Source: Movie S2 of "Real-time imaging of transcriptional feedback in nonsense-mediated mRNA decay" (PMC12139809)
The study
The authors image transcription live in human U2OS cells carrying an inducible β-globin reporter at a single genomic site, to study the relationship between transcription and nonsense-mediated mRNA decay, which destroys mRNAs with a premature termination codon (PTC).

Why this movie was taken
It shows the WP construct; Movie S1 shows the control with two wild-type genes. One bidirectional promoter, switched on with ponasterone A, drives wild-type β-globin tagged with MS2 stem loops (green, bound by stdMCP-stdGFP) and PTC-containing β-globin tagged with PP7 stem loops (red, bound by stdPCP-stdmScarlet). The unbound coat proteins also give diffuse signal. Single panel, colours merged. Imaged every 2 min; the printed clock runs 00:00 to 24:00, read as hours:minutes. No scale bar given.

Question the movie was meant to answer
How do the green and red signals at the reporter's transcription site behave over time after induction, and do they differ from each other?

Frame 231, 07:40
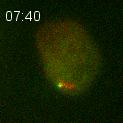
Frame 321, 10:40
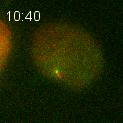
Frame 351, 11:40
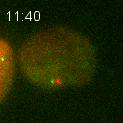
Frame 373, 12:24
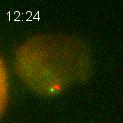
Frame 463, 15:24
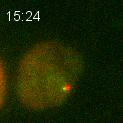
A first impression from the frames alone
A long-lived PCP-only body sits beside the gene and has no MCP counterpart. Seen: from about 05:36 to 24:00 a PCP-rich mass adjoins the shared focus, is larger than it, and never carries comparable MCP. It shrinks at times but always returns and stays next to the gene. Known: classical NMD acts on translated cytoplasmic mRNA, so it does not predict a nuclear store of PTC RNA at the gene. Inference: PTC-containing RNA is probably retained or slowly released near its gene. A smaller late PCP lobe in the two-wild-type control, recorded in my notes, means the PP7 label or PCP may contribute.

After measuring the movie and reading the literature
Faulty-message RNA lingers beside its own gene
In one filmed cell, a red patch marking the RNA of a gene with a premature stop signal sits beside the active gene for most of a day while the normal gene's signal stays a small green dot; the paper itself reports this kind of patch, and the one filmed control cell with two normal genes also grows a smaller red lobe in its last hours.

What cannot be tested here comes first: no label swap, RNA FISH or second WP movie is available, so the cause and the identity of the RNA are untested. Everything measured is one WP cell and one WW cell.

The observation holds. From frame 169 to the end, red lying more than 3 px from the green peak covers a median 46 px and is present in 277 of 277 sampled frames at 1.5 times nuclear level. At 2.0 times it drops out in 26 of 277, in three spells, and returns each time. So it shrinks and recovers; whether it is 'always' there depends on the threshold. Green in the same area never reaches half of red (0 of 277), though the green focus itself is clearly seen in most frames. The patch touches the green focus; only one frame has a separate red piece. Its size does not follow green brightness. Colour misalignment is excluded because the direction from green to red turns over time, and clipping is excluded because unclipped frames give the same area. One correction: the red is already large by 2-4 h, before a clear green spot, so 05:36 is not its beginning.

The control is not clean. The WW cell is compact in frames 169-570 (ratio 1.00) but carries a red lobe at 20-24 h (35 px, ratio 1.71, against 3.17 in WP over the same hours). WP frames from those hours are larger in 88% of random pairs, and all WP frames from 169 on in only 72%.

The best reading is RNA of the PTC gene held at or touching that gene. The authors say so: Fig 2 shows the same green dot with a red rod and explains it as retained nascent transcripts on a stretched gene. Their chase, and the CHX, NMDI14 and importazole tests against a DMSO wash, support dependence on translation, NMD and nuclear import. A PP7 gene cut by a ribozyme does not enlarge, which speaks against the label alone. These plots show mean intensity rather than size, and the movie cannot separate nascent RNA from a granule. Against a general rule, PMC3366927 found no raised beta-globin PTC pre-mRNA in HeLa or MEL cells.

The finding is therefore real and is the paper's central result; the idea of PTC RNA held at its gene is older still (cited). The only thing left outside the text is one late red lobe in one control cell, against unremarkable averages in 10 WW cells. A WP label swap would decide whether it matters.

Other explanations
1) PP7/PCP contribution independent of the PTC. For: late WW lobe, offset 2.4-3.4 px with steady direction (resultant 0.89); integrated red/green 1.56 and red area larger than green in 71% of WW frames; against late WW, WP is larger in 72% of random frame pairs (88% for the same hours), so they overlap. Against: WW compact for about 19 h; S2B not significant in 10 WW cells; PP7 with a ribozyme does not enlarge, 15 cells (S7B). Main cause about 12%; some contribution about 40%. Untested: label swap.
2) Released RNA in a granule touching the gene. For: often rounded and offset. Against: forms a line from the focus in frames 207-269, and no separate piece in 276/277 frames. Neither settles it; about 25%, overlapping with the main reading.
3) More initiation at the PTC gene. Against: the text states equal burst frequency, though the Fig 5B/C panels look interchanged relative to the legend; slow chase decay. About 12%. The movie cannot test it.
4) Colour offset, bleed-through, clipping. Against: turning offset, green/red at most 0.41, same result in unclipped frames. Under 3%.
5) 24xMS2 versus 18xPP7 brightness. Could change intensity, not shape or position. Under 5%.

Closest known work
PMC12139809 (opened): nearest; same experiment, observation and conclusion. What is left beyond its text: the late lobe in one WW cell. PMC8664836, Sato and Singer 2021 (opened, a check, passages only): same reporter, with a WW label 'Switch' for smFISH mRNA counts; the only passage returned for my words does not concern enlarged sites. PMC3366927 (opened): cites de Turris 2011 for Ig-mu PTC RNA retained at its transcription site, dependent on UPF1 and SMG6, and lists Muhlemann 2001 (title); neither read. Its own result differs: beta-globin PTC pre-mRNA is lower in MEL cells and normal in HeLa, which speaks against a general rise in unspliced beta-globin RNA. PMC6447362, Singh 2019 (opened): loss of UPF1 retains poly(A) RNA at fly gene loci, not PTC specific. PMC2902512 (not opened, abstract): splice-defective beta-globin RNA retained via Rrp6. PMC13330901, published version: unavailable.

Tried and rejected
First automatic segmentation took in the bright neighbour and gave unusable values; replaced by tracking. A 10-px window clipped the rod in 89/277 frames; repeated with 16 px. Rejected: repeated frames, fixed colour offset, bleed-through, clipping, low green sensitivity. Withdrawn: an earlier statement that the enlargement never resolves, because it depends on the threshold (26/277 frames fail at 2.0x). No PTC label swap found in the material read. A guessed PMC id for de Turris 2011 failed.

